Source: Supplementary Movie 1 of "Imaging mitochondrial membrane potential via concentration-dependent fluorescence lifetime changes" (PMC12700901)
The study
The authors test whether the fluorescence lifetime of PK Mito Deep Red (PKMDR), a positively charged far-red dye of the inner mitochondrial membrane, can be used to read mitochondrial membrane potential in mitochondria, cells and tissues.

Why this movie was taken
To test the dye on mitochondria without the rest of the cell, so that other membranes cannot contribute. Mitochondria purified from mouse heart lie on a coated glass-bottom dish in respiration buffer, stained with 500 nM PKMDR. During filming, succinate (2.5 mM, a complex II substrate; two additions) and later FCCP (2 µM, an uncoupler that dissipates membrane potential) are added; the frames of addition are not given. Single panel, confocal lifetime imaging (FLIM). Colour presumably codes lifetime and brightness the signal intensity, but no colour key is given. One frame every 15 s, 51 frames, clock (min:s) 00:00 to 12:30. Scale bar 20 µm.

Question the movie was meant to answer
Do the brightness and fluorescence lifetime of the dye in isolated mitochondria change over the recording, and if so, when and how?

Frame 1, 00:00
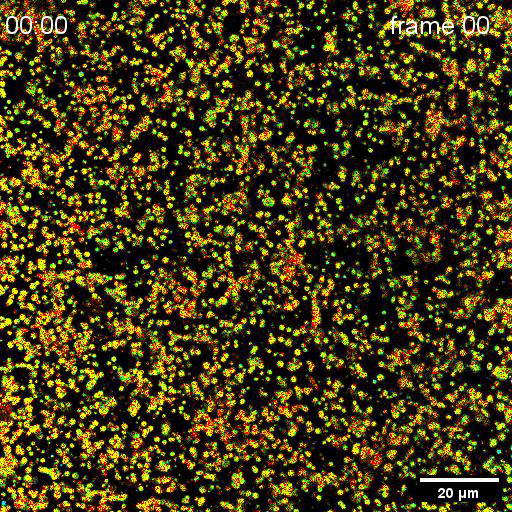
These are heart mitochondria stripped of their cells, so fuel, ions and dye reach them directly from the buffer. In the inner membrane, succinate is oxidised by complex II, and its electrons pass through ubiquinone to complexes III and IV, which pump protons out of the matrix. Complex II itself pumps none. The resulting potential, negative inside, normally drives ATP synthase and draws in cations such as PKMDR. Adding succinate should therefore raise the potential, while FCCP should collapse it by carrying protons back across the membrane. The test is whether dye crowding or its changed membrane environment alters lifetime as well as brightness; crowded dyes often self-quench, which shortens lifetime.

At the start, the organelles have already taken up or bound PKMDR: thousands of separate, rounded bodies about 1–1.5 µm across, some in clumps, stand out from nearly dark buffer. That size fits isolated heart mitochondria, which typically round up once freed from the packed muscle cell. Lifetime is mixed across the population and even within single organelles, though few photons per pixel probably cause much of that fine speckle. Staining alone does not prove they are energised, since a lipophilic cation also binds depolarised membranes. I take this as the probable pre-succinate baseline, perhaps with some potential from leftover substrates.

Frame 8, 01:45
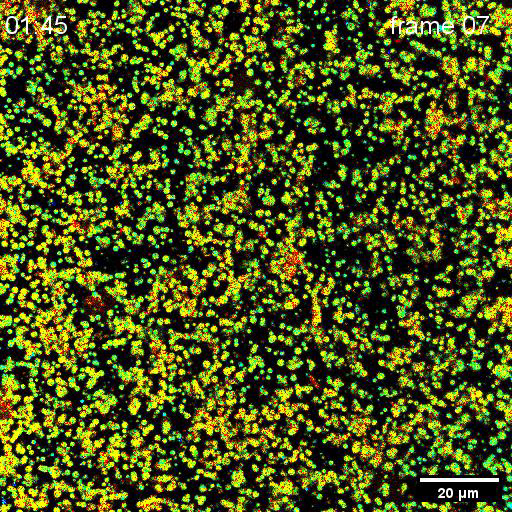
The mitochondria have probably begun oxidising the first dose of succinate: complexes III and IV pump protons out faster, and the more negative matrix draws extra PKMDR into the inner membrane. Brightness starts to climb at 00:30–00:45 while lifetime is still nearly steady; lifetime then shifts from 01:00 and keeps moving in one direction to 01:45. Sparsely placed organelles become about half again as bright and dense groups about a fifth brighter, though the brightest are limited by the display. Dye gain followed closely by a lifetime change is what crowding in the membrane should produce. The organelles stay in place, so this is a change in the dye within the same mitochondria. A flat start followed by a clear onset fits an addition better than slow staining, though renewed dye loading is not excluded.

Without a key, the direction of the lifetime change is uncertain; if the usual short-to-long rainbow applies, it is shortening, as expected if the dye is self-quenching. Single mitochondria were already slightly ahead of the clumps at the start and now shift most, perhaps because clumps contain damaged organelles or receive substrate and dye more slowly.

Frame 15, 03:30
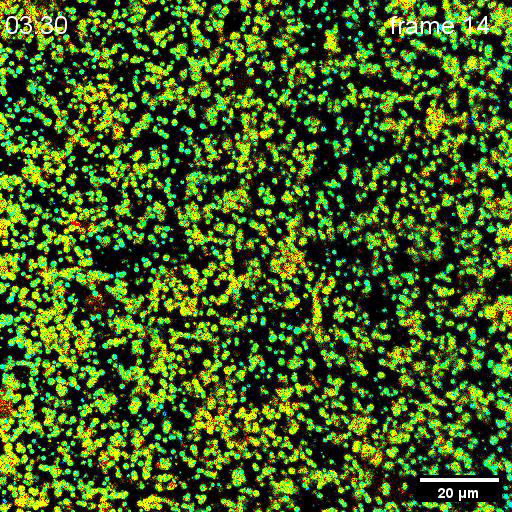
The mitochondria probably keep drawing PKMDR into already energised inner membranes, since its lifetime moves further in the same direction across nearly the whole population. The shift is now slower than in the first burst and keeps slowing towards 03:30, with no sudden step. Respiration on succinate usually raises the potential within seconds to tens of seconds, so this tail more likely reflects dye equilibrating across the membranes; simple continued loading would also fit.

Brightness climbs further until about 02:30 and then levels off while lifetime still creeps on. If the lifetime is shortening, self-quenching could be offsetting the extra dye, though the display limit also hides gains in the brightest organelles. The organelles stay in place. Their apparent width grows slightly as they brighten, so gross swelling from a permeability transition is unlikely but slight swelling cannot be excluded.

Large clumps move the same way but more slowly than single mitochondria, so the gap between them widens. Delayed access or crowding explains this better than widespread damage, which should leave some clumps unresponsive. A diffuse patch among the organelles keeps its original lifetime and gains little brightness, so the shift belongs to the mitochondria rather than to instrument drift.

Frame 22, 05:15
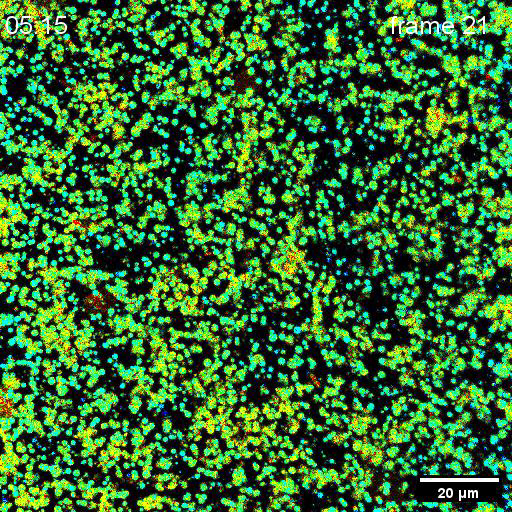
The mitochondria have probably received their second dose of succinate, because the lifetime of PKMDR starts moving faster again after a slow phase. It barely changes from 03:30 to 03:45, creeps onward to 04:45, then shifts clearly at 05:00 and most strongly by 05:15, still in the original direction. More electrons entering through complex II would let complexes III and IV pump harder, raising the potential and packing more dye into the inner membrane. Simple dye loading should slow as it nears equilibrium, so this late acceleration weakens that explanation without excluding it. Single mitochondria and clumps speed up together although they stand at different lifetimes, so the acceleration is not just a feature of how lifetime is displayed.

Brightness resumes a small rise of about a tenth, so lifetime is now the more responsive readout. Single mitochondria lead and large clumps lag by the widest margin yet, consistent with slower access of substrate or dye to clump interiors. A diffuse patch keeps its lifetime, arguing against instrument drift, but it too begins to brighten by 05:15. Some extra dye or out-of-focus light is therefore reaching structures other than mitochondria, as mixing during an addition could cause. Nothing reverses as an uncoupler should make it do, so FCCP has probably not been added.

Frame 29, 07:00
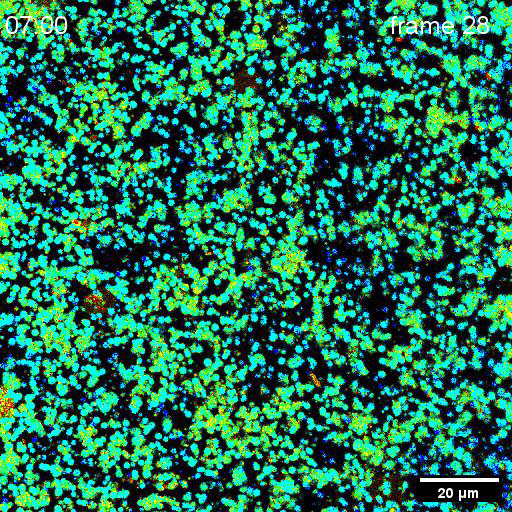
The mitochondria are probably still responding to the second succinate dose, with complexes III and IV sustaining a higher potential that draws more PKMDR into the inner membrane. Its lifetime keeps moving in the original direction across nearly the whole population, fastest up to about 06:15 and by smaller steps to 07:00. This smooth slowing suggests that the dye is approaching a new balance between uptake and leak, though neither the potential nor the dye load is measured directly.

Single mitochondria gain almost no further brightness while their lifetime shifts strongly, consistent with added dye offset by quenching if the lifetime is shortening, or with the display limit. Dense groups still brighten a little and have begun to close the lifetime gap, as expected if substrate, oxygen or dye simply takes longer to reach their interiors. Isolated mitochondria, including small dim ones between their neighbours, have shifted furthest.

The diffuse patches keep their original lifetime, so the lifetime response belongs to the mitochondria. They and the spaces between organelles brighten slightly, however, so part of the brightness gain may be dye loading in general or scattered light. A rod-shaped particle drifts slightly with its surroundings, probably because light from neighbours mixes into it. No reversal suggests FCCP action yet.

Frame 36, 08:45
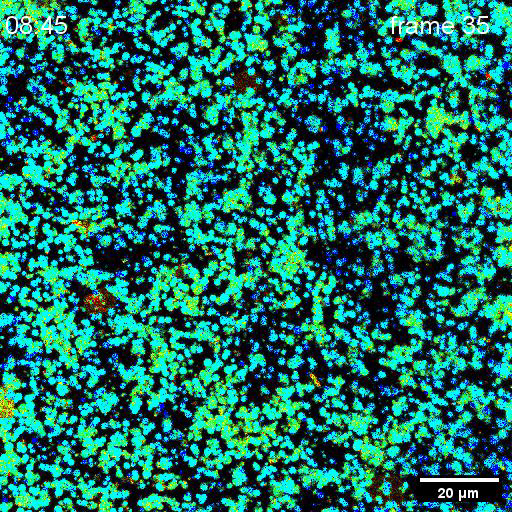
The mitochondria probably remain energised on succinate and continue to concentrate PKMDR in their inner membranes, as its lifetime creeps further in the original direction by ever smaller steps from 07:00 to 08:45. No new burst marks a further addition. The smooth decay fits dye settling slowly towards a balance with a potential that is already high; slow loading without a further rise in potential would also fit.

Dense groups move closer to the lifetime of their single neighbours, which supports delayed access of dye or substrate inside them. More small, sparsely placed mitochondria reach the far end of the lifetime range. The organelles brighten only slightly overall, so the lifetime change is not accompanied by dye loss; stronger self-quenching, if lifetime is shortening, and the display limit could both hide further uptake.

A diffuse patch among the mitochondria keeps its original lifetime, so instrument drift remains unlikely. The population shows no reversal, hence no sign of FCCP action yet.

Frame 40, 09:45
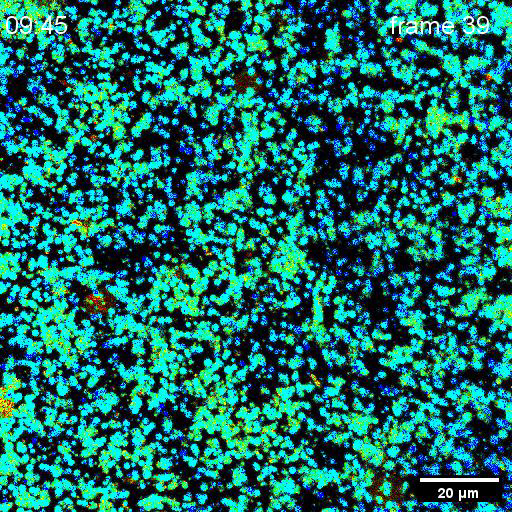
The mitochondria now hold nearly steady. PKMDR's lifetime creeps only slightly further from 08:45 to 09:45, with no step in either direction. After the long drift, this suggests that dye entry and leak are close to balance while complexes III and IV keep pumping on electrons from succinate. It could also mean that the dye's lifetime has reached the limit of its response while the potential still changes.

Single mitochondria remain ahead of the dense groups, which are still catching up a little. The slow closure keeps delayed access plausible, but a gap also existed at the start, so clumped organelles may in addition have lower potential or hold less dye each, or out-of-focus light may blend their lifetimes.

Brightness is level, with a loss of only a few percent in single mitochondria that could be bleaching. FCCP would normally collapse the potential within seconds, so the lack of reversal or general dimming suggests it has not yet acted. Retained dye could hide an early fall, however. The organelles stay in place without evident swelling.

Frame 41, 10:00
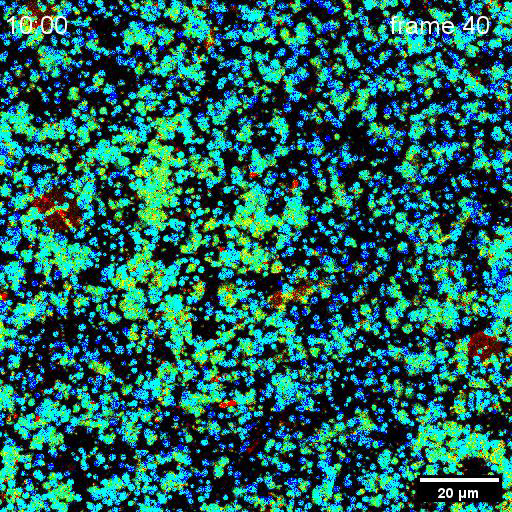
The mitochondria in view at 10:00 are a different set, because the arrangement of single organelles, clumps and diffuse patches no longer matches 09:45 anywhere in the field. They held their places on the coated dish until now, so the field or focal plane most likely moved, perhaps during an addition or a stage adjustment. Biological rearrangement within 15 s is unlikely.

As a population, these mitochondria keep the shifted PKMDR lifetime and about the same brightness as the earlier set, so they probably stay energised and retain their dye. Single organelles are, if anything, slightly further along in the original direction, while dense groups sit about where clumps sat before. The field looks more mixed because it holds larger clumps and several large diffuse patches, which show the lifetime such patches had in the first field. That two separate fields agree suggests that the response was general across the dish rather than peculiar to the first field or produced by repeated illumination there. There is no sign of dye release, so FCCP has probably not acted. The organelles remain rounded and similar in size, without evident swelling.

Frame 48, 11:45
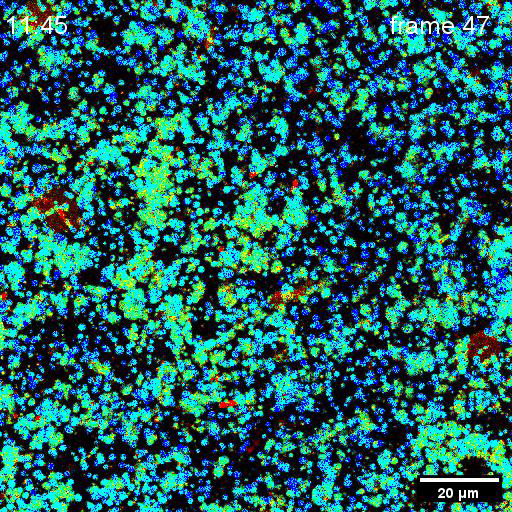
The mitochondria most likely remain energised on succinate, with complexes III and IV still holding PKMDR in their inner membranes. The same organelles can be followed from 10:00 to 11:45; their brightness is constant and their dye lifetime does not move back toward its starting value. Many single, sparsely placed mitochondria instead creep slightly further in the original direction, mainly between 10:30 and 11:15, and then hold steady. The change is small beside the pixel speckle, and dense groups make a similarly small move.

FCCP normally acts within seconds, so over 100 s without reversal makes an addition at the field change unlikely, unless retained dye hides the fall. The disturbance could instead have been a succinate addition, leaving my timing of the second dose at about 05:00 uncertain, although the response here is far smaller than that one.

Dense clumps still lag, and the diffuse patches keep their original lifetime, arguing against drift. No swelling is evident.

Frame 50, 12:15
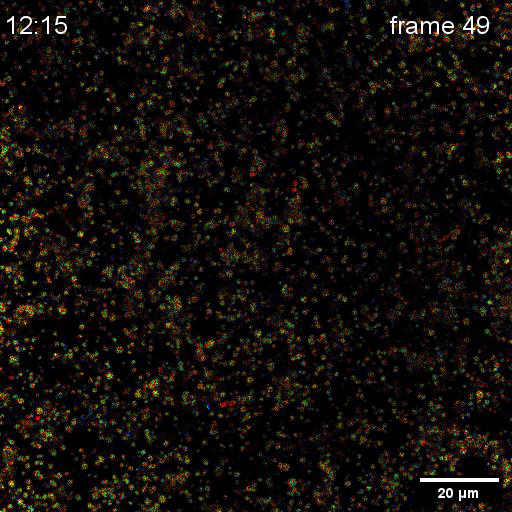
The mitochondria have most likely lost their membrane potential to FCCP, which carries protons into the matrix faster than complexes III and IV can pump them out. With nothing holding the cation inside, PKMDR leaves. At 12:00 the organelles are about a tenth dimmer across the whole field, yet their lifetime moves slightly further in the original direction, so this first dimming is not yet the reversal and may be a small focus change. By 12:15 they have lost at least four-fifths of their signal, and what remains is scattered around or slightly beyond the starting lifetime. This first reversal, within about 15 s, suits an uncoupler. Dye that stayed inside would probably brighten if crowding had been quenching it, so such deep dimming suggests substantial release.

Faint organelles and clumps remain in recognisable places without evident swelling, so wholesale detachment or bursting is unlikely. The diffuse patches, which had not responded before, fade about as deeply, however, and rod-shaped particles lose more than half their signal. Dilution or a focus shift on addition, or loss of free dye, may therefore contribute to the dimming. With so few photons, individual lifetimes are unreliable; only the population's return is persuasive.

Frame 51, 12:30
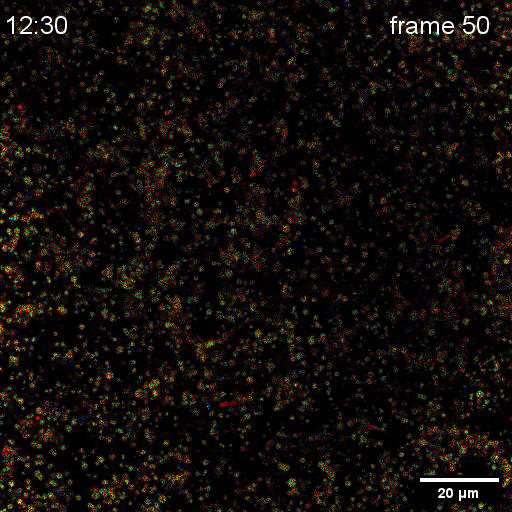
The mitochondria probably stay depolarised, with FCCP still cycling protons inward and cancelling whatever complexes III and IV pump out. The PKMDR signal does not recover by 12:30. It fades by less than a tenth further, so most of the loss came in the fast step before 12:15. The remaining dye is probably the fraction that binds inner membranes without needing a potential, plus some still leaking out. Its lifetimes stay widely mixed, with no return to the shifted state, but the low signal makes any further trend unreliable.

Organelles and clumps keep their places without evident swelling, so the dimming reflects dye loss more than detachment. Small rod-shaped particles also remain visible with a nearly uniform lifetime, which makes a complete loss of focus unlikely, but they too are much dimmer than before, so dilution or a smaller focus shift probably contributes. Over the recording, lifetime thus shifted over minutes in two faster phases, with brightness rising mainly in the first, then both reversed abruptly together, as expected for a potential-dependent dye.

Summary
Isolated heart mitochondria oxidise succinate at complex II. Complexes III and IV use its electrons to pump protons out of the matrix, and the resulting potential, negative inside, draws the cation PKMDR into the inner membrane. FCCP carries protons back and removes that pull. The organelles were already stained at 00:00, with a mixed lifetime that was nearly steady until 00:45. Brightness rose from about 00:30 and lifetime shifted in one direction from 01:00; both slowed by 03:30. Lifetime sped up again around 05:00–05:15, then slowed smoothly to 09:45. Sparsely placed mitochondria roughly doubled in displayed brightness, mostly before 02:30. This fits rising potential after two succinate doses, but dye loading could also contribute, since non-mitochondrial patches brightened during the second phase. A different field appeared at 10:00, and its mitochondria kept the shifted lifetime, creeping slightly further by 11:15. They dimmed by about a tenth at 12:00, then by 12:15 had lost at least four-fifths of their signal, and the remaining dye returned to about its starting lifetime. This probable FCCP response lasted to 12:30, consistent with depolarisation and dye release.

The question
Yes: both properties change, and the movie shows this clearly. In the same mitochondria, lifetime shifts progressively between 00:00, 05:15 and 08:45 (frames 00, 21, 35), and brightness rises substantially, mainly early, by an amount the display limit understates. In the second field, the shifted lifetime persists at 11:45 (frame 47); between 12:00 and 12:15 (frames 48–49) brightness collapses and lifetime reverses, with no recovery at 12:30 (frame 50). The movie only partly answers why. Diffuse patches keep their lifetime throughout the first field, and the study's movies of cells and neurons show no one-way shift of this size over similar times, so instrument drift or imaging alone is unlikely. Unmarked additions, no untreated control on isolated mitochondria and the field change leave dye loading, dilution and focus as contributors. Shortening followed by lengthening is likely but needs the colour key, and final lifetimes rest on few photons.

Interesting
Mitochondria in dense clumps lag behind single ones. A small gap exists at 00:00, is widest near 05:15, then narrows, though some persists at 11:45. Crowding may limit oxygen, substrate or dye, clumps may hold damaged organelles, or out-of-focus light may blend lifetimes. The lag is well supported, its cause is not. Varying density and dye dose, with an independent potential probe, would separate these.

Mitochondria end much dimmer than they began, although their lifetime returns to about the start or slightly beyond. They may have been partly energised by leftover substrates at 00:00. I am moderately unsure, because dilution, bleaching or focus could also dim them. FCCP before succinate, a vehicle addition and rotenone or antimycin controls would test this.

Diffuse, angular patches become more visible, mainly after about 05:00, keep nearly the original lifetime, and vanish with the final dimming. They may be membrane or cell fragments binding dye weakly without a potential; their identity is a guess. Their loss could reflect dilution, refocusing or a direct FCCP effect. Membrane and mitochondrial protein markers, z-stacks and a vehicle addition would distinguish these.

